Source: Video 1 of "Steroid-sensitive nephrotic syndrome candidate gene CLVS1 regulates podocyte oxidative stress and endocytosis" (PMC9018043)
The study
The authors found a variant in the gene CLVS1 (clavesin-1) in a family with steroid-sensitive nephrotic syndrome. They test what the gene does in zebrafish and in cultured human podocytes, the kidney filtration cells, including CRISPR-edited lines.

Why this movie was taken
It is the control in a set of three; the others show CLVS1-knockout podocytes without and with steroid (dexamethasone). Conditionally immortalized human podocytes, listed only as control (probably unmodified and vehicle-treated), are kept in serum-free medium. Single panel: bright field (grey) overlaid with green, a caspase-3 substrate (NucView) that fluoresces when cleaved, reporting apoptosis, and red, propidium iodide, marking late apoptotic and necrotic cells; overlap looks yellow. Automated live imaging, one image every 2 h according to the methods; total duration is given as 48 h in the methods and 72 h elsewhere. No clock is printed. Many file frames are repeats (about 37 distinct). Scale bar 1000 µm.

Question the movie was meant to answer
Do control podocytes kept without serum show caspase-3 activity or propidium iodide staining, and if so when and in how many cells?

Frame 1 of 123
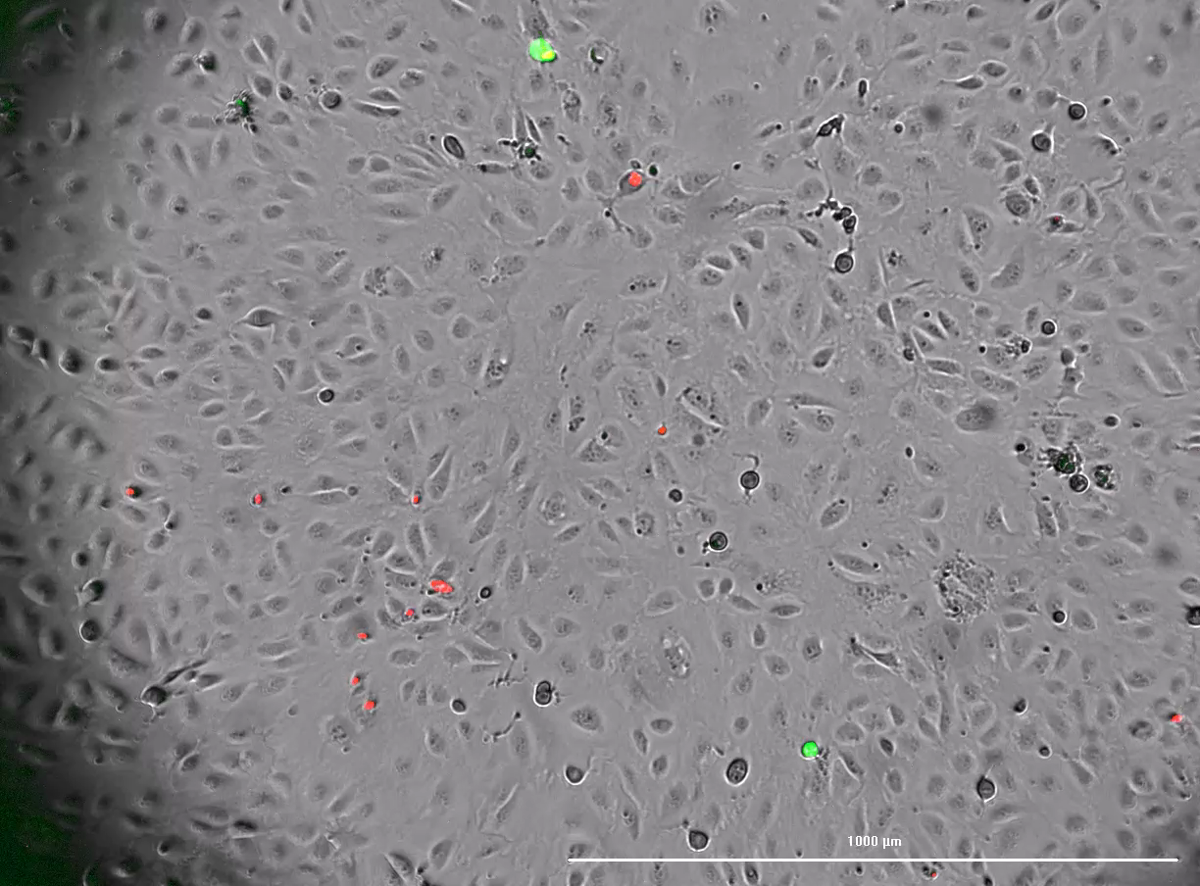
Podocytes wrap the kidney's filtration capillaries with interlocking foot processes; they are largely non-dividing in the body, so lost cells are poorly replaced and the filter leaks protein. These cultured human podocytes lack that architecture and instead spread flat on the dish. Withdrawing serum removes growth and survival factors, which in many cell types tips the balance toward mitochondrial release of cytochrome c and caspase-3 activation. NucView enters living cells and, once caspase-3 cuts it, binds DNA and fluoresces; propidium iodide reaches DNA only after the plasma membrane fails. A cell dying by apoptosis should therefore gain NucView first and propidium iodide later, whereas propidium iodide alone suggests necrosis or an old corpse.

At the start, the population is overwhelmingly alive: hundreds of spread, polygonal to spindle-shaped cells form a nearly continuous layer and carry neither signal. Only two bodies are brightly NucView-positive, one partly overlapping propidium iodide, so its membrane has probably already failed. About a dozen propidium iodide spots, mostly small and compact without NucView, mark permeable cells or remnants, probably left from plating or medium change. Scattered rounded, unlabelled cells could be dividing, loosely attached or detaching. Faint NucView-channel signal in dark clumps may be debris autofluorescence. This is the baseline for judging later death.

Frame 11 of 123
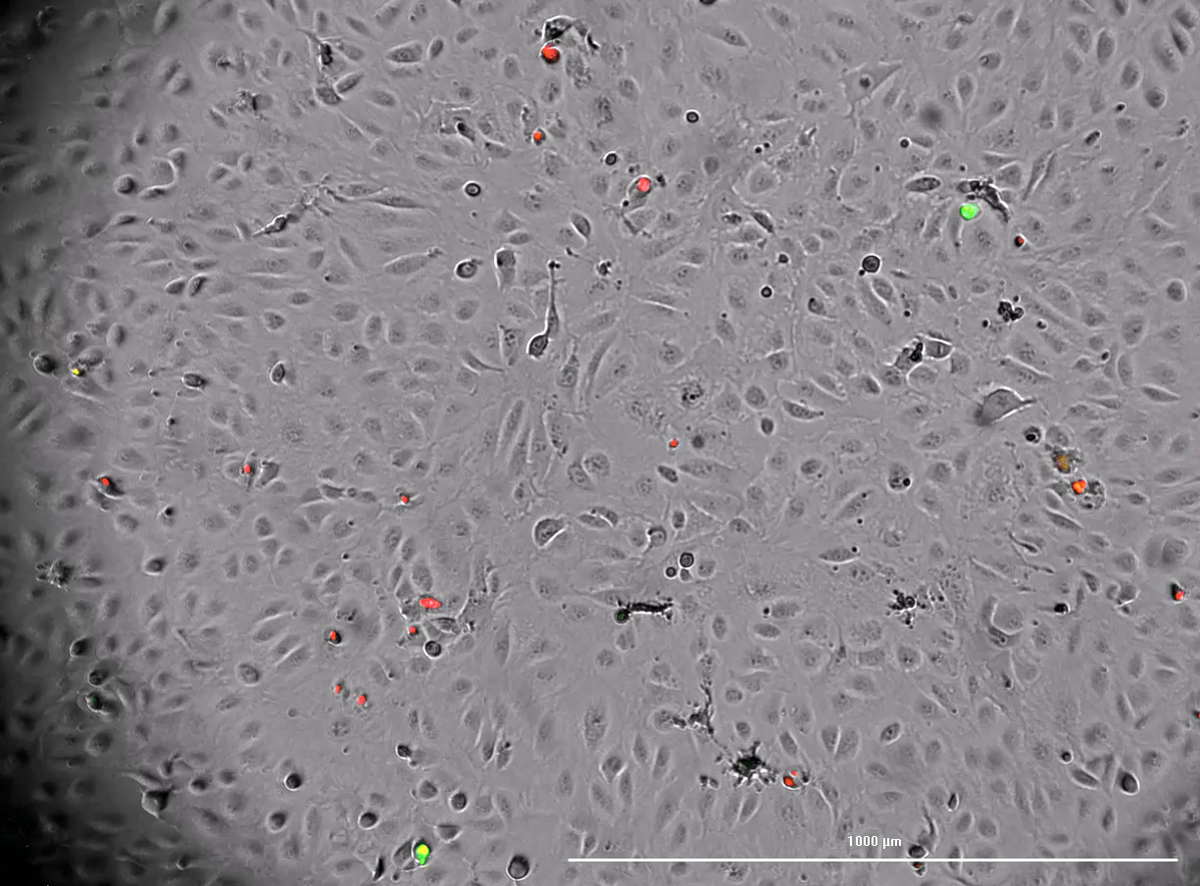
Caspase-driven death is running at a low, steady level, and individual podocytes now complete the predicted sequence. Both cells that were bright for NucView at baseline became mainly propidium iodide-positive by the next distinct image, about 2 h later if the stated interval holds. Their membranes failed, as expected in culture without phagocytes to clear them. NucView faded at the same time, perhaps because propidium iodide displaces or quenches it on DNA.

New deaths follow one at a time: a rounded cell beside a dark clump went from unlabelled to double-positive and then mostly propidium iodide-positive, another near the lower edge gained NucView and then propidium iodide, and a third has just turned on NucView beside a shrivelled neighbour. That clump has also gained propidium iodide, so its faint NucView may have been real rather than autofluorescence.

Most of the original propidium iodide spots persist as attached corpses, so they are not new deaths. Hundreds of unlabelled cells still form a nearly continuous layer.

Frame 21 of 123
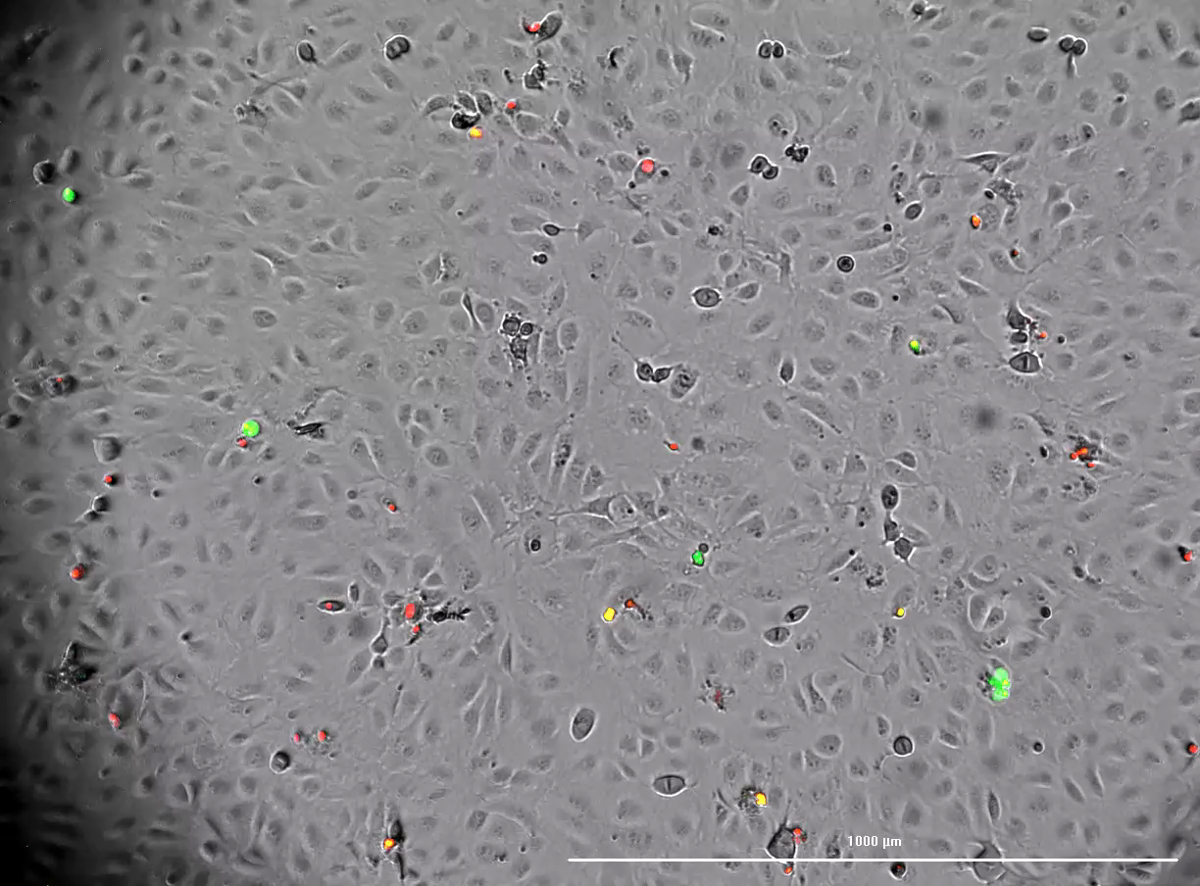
Caspase-driven death has picked up, then eased: clear or partial NucView rose from about three podocytes to about a dozen over the first two image steps (about 4 h), then slipped to about nine as several became permeable faster than others lit up. Newly positive cells are scattered, as expected if each crosses its own apoptotic threshold as survival signals fade. In the lower right, a shrivelled, unlabelled cell gained small NucView spots and then bright lobes, suggesting that it collapsed before the reporter lit up and is now breaking into apoptotic bodies.

The two cells brightest for NucView earlier have become mainly propidium iodide-positive. The time to membrane failure varies: one new cell near the left edge changed over by the next image, while two others in the left half have kept NucView for two images.

Cells are also dividing. Rounded, unlabelled cells show a dark midline bar, probably a metaphase plate, and several lie in pairs like new daughters. This supports the earlier suggestion of division and implies that these immortalized cells have not fully left the cell cycle. The layer remains nearly continuous, perhaps because division offsets some losses.

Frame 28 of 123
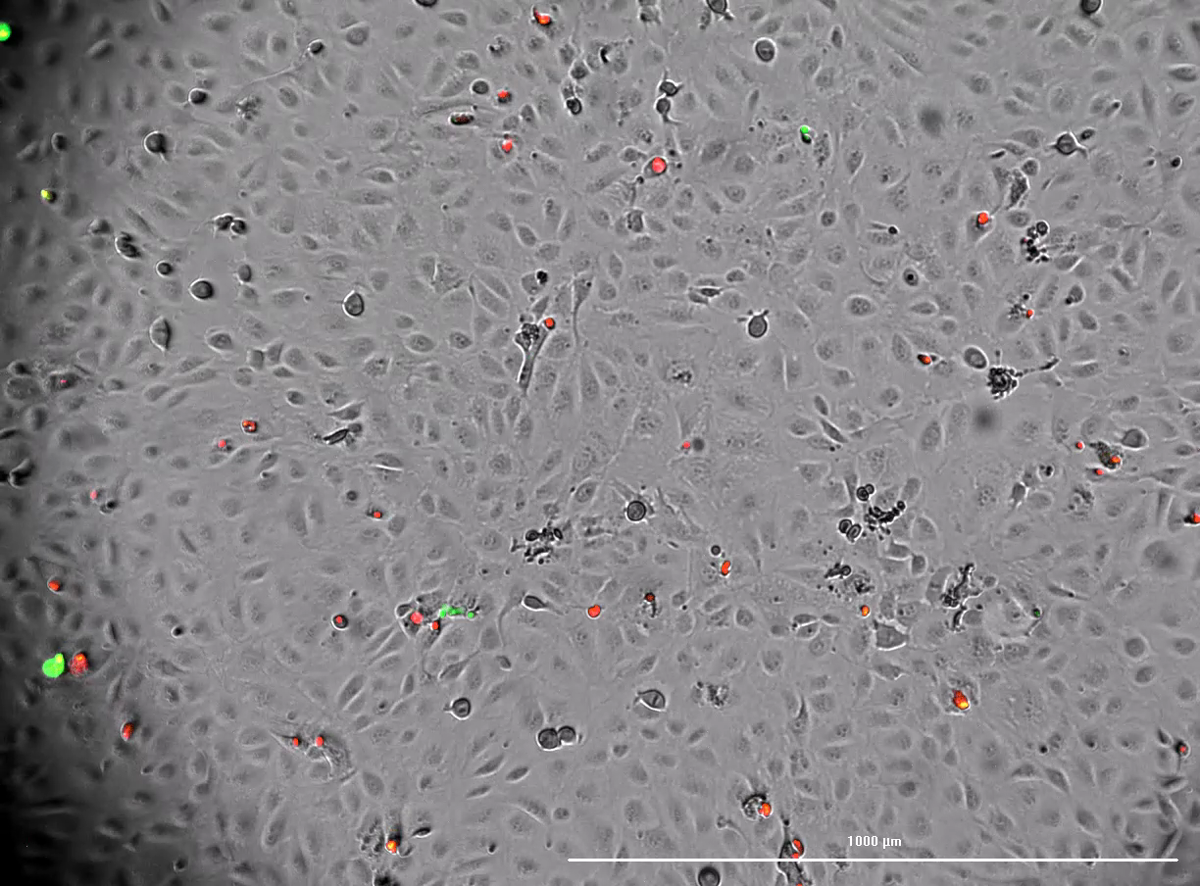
Apoptotic podocytes are moving through membrane failure faster than new ones switch on caspase-3. Clear NucView has dropped from about ten cells to about five, while propidium iodide-positive corpses remain abundant. The bright cell left of centre went from NucView-positive to double-positive to propidium iodide-only over two image steps, roughly 4 h. The fragmenting lower-right cell followed the same order, supporting membrane failure after caspase activation. NucView is therefore transient here, and its count at any moment understates total deaths.

New deaths continue. At the lower-left edge, a shrivelled, unlabelled clump gave way to two bright bodies, one already double-positive; that one is now mainly propidium iodide-positive while its neighbour retains NucView. A cell beside the lower-left corpse cluster now carries NucView in several fragments.

Several grape-like, blebbed clusters remain unlabelled. They may be collapsing cells that the reporter has not yet marked, or detached debris. Most cells remain spread and unlabelled, and a touching rounded pair suggests continued division.

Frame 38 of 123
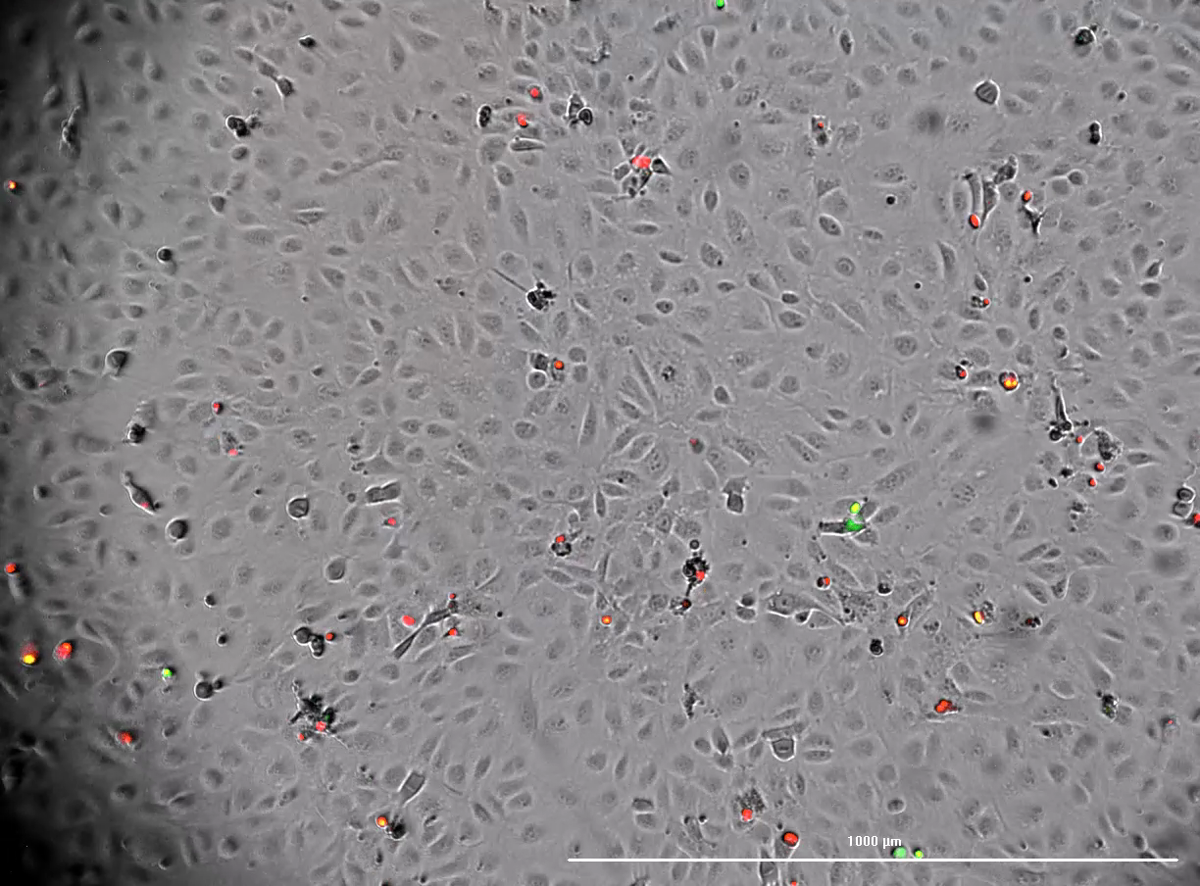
Apoptosis continues one podocyte at a time, with visible collapse preceding the reporter. At least five of the blebbed clusters from the last note (one beside the centre, the others in the right half) have since gained NucView at or beside the same sites, and most have already become mainly propidium iodide-positive. This favours dying cells over inert debris. Caspase-3 may become active before enough cleaved dye reaches DNA, so contraction and blebbing can come first.

The steps vary in pace. One right-hand cluster, probably a single cell, contracted into a dense, still unlabelled body for one more image, then appeared as a round, brightly NucView-positive cell and was largely permeable by the next, so collapse led the reporter by about 4 h but membrane failure followed within roughly 2 h. The bright lower-left cell took about three images to shift from NucView to mostly propidium iodide.

New NucView-positive bodies elsewhere keep the number of clear ones near five. At least one propidium iodide spot on the left has disappeared, probably by detachment or fading, so standing counts of either dye miss some deaths. Hundreds of spread, unlabelled podocytes still maintain the layer.

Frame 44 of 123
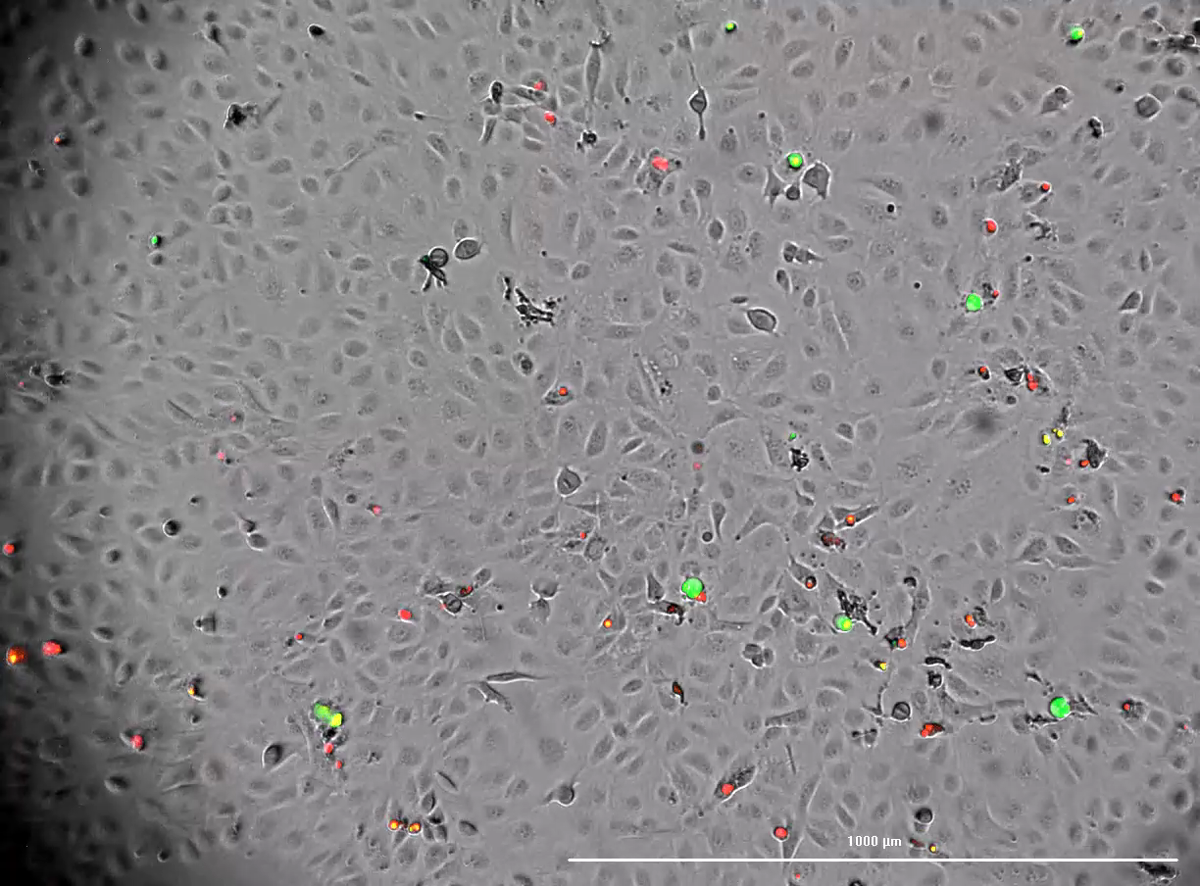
Caspase-3 activation has surged again: roughly ten podocytes now carry clear NucView, up from about five, and most of the rise came in the last image step (about 2 h). Several lit up where dark, blebbed, unlabelled clusters stood one image earlier (upper centre, upper right, right of centre). This strengthens the idea that contraction and blebbing precede detectable reporter. The lower-left cluster brightened strongly for NucView beside older propidium iodide-positive remnants, and is already dimming with a double-positive portion.

The bright cell right of centre became double-positive, then mostly propidium iodide-positive, over about 4 h, repeating the apoptotic order.

Near the centre, a rounded cell with a mitosis-like midline bar gave way to a shrivelled clump with faint NucView nearby. It may have died during or after division, though this spacing of images cannot prove identity. Deaths remain scattered, probably reflecting individual thresholds, and hundreds of spread, unlabelled cells still maintain the layer.

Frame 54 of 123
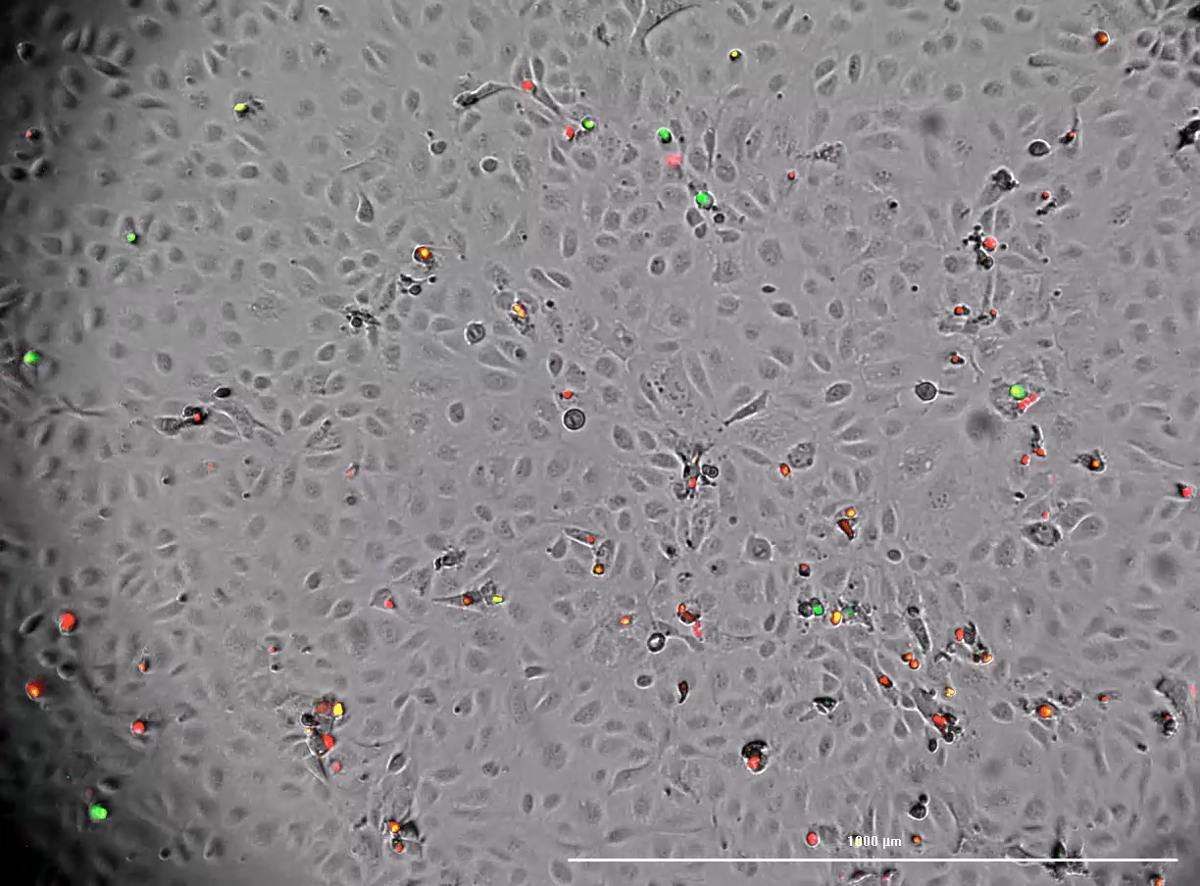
Caspase-3 activation is keeping pace with membrane failure, so the surge's cells have largely turned propidium iodide-positive while new ones replace them. About eight podocytes carry clear NucView, near the last count, and permeable corpses have become more numerous.

The surge cells took different times to fail. The upper-centre cell was propidium iodide-positive by the next image (about 2 h), the bright cell just below centre needed two images, and the large lower-right one stayed mainly NucView-positive until it shifted over the third (about 6 h). A small left-hand body still shows NucView alone, so some membranes hold longer.

The blebbed cluster left of centre stayed unlabelled for at least one more image, then appeared double-positive, as if reporter activation and membrane failure both fell within one interval. The clump that may have died around division became double-positive, then mostly propidium iodide-positive, confirming its death.

New activations remain scattered, including two near each other in the upper centre. The surrounding layer is still nearly continuous.

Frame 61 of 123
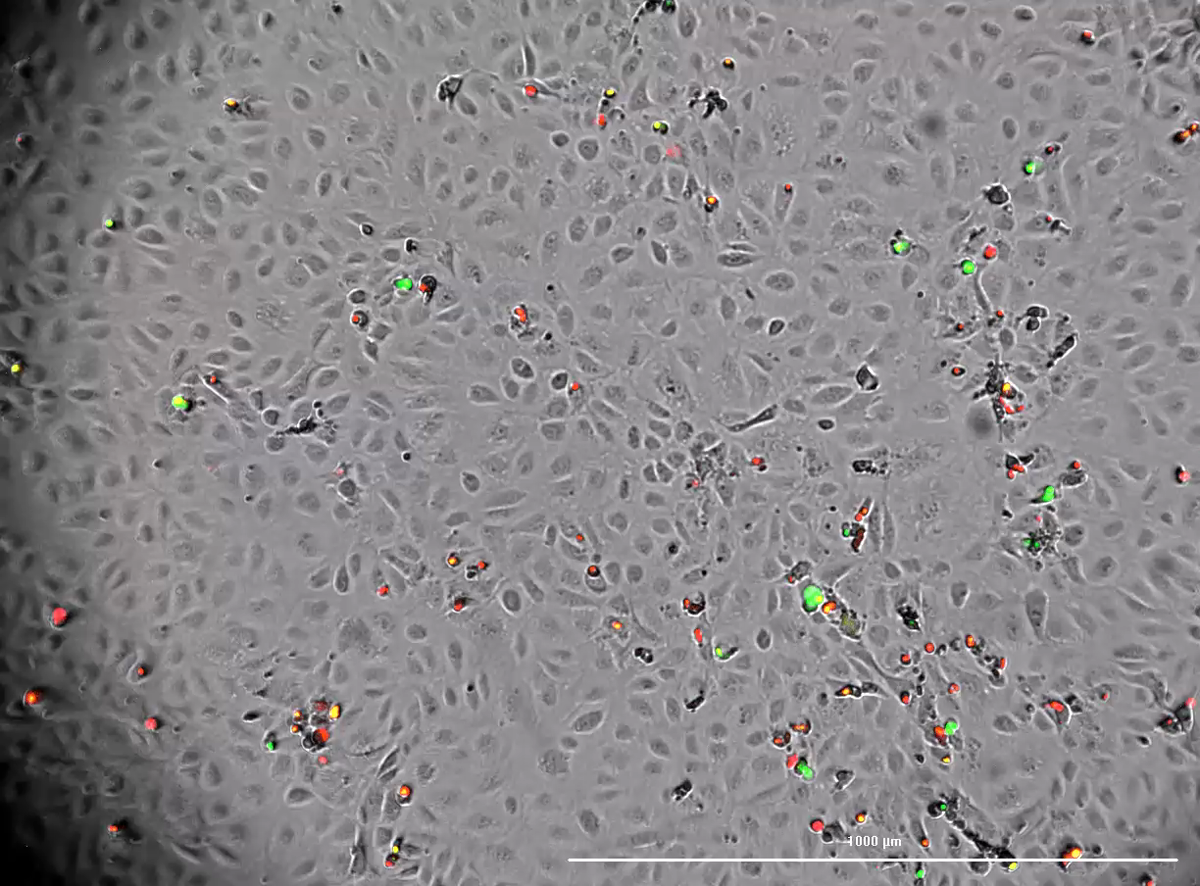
Caspase-3 activation is accelerating: roughly fifteen podocytes or fragment clusters now carry clear NucView, about twice the last count, although cells were also becoming permeable. The rise built over two image steps (about 4 h), perhaps because prolonged serum loss is bringing more cells to their apoptotic threshold.

At the right, a large, rounded-up cell became an unlabelled blebbed cluster, then gained NucView by the next image, a clear case of collapse preceding the reporter. Other shrivelled clusters, including one right of centre, have stayed unlabelled for two images, so that lag varies.

The two neighbouring upper-centre cells failed separately: one gained propidium iodide by the first new image, the other by the second. In the lower-right cluster, two bodies brightened together, but one then lost most of its NucView while gaining only faint, diffuse propidium iodide, as if its membrane were starting to leak and its contents, perhaps including DNA, were dispersing.

Several new activations adjoin older corpses, hinting at local influence or simple crowding. Most podocytes remain spread and unlabelled.

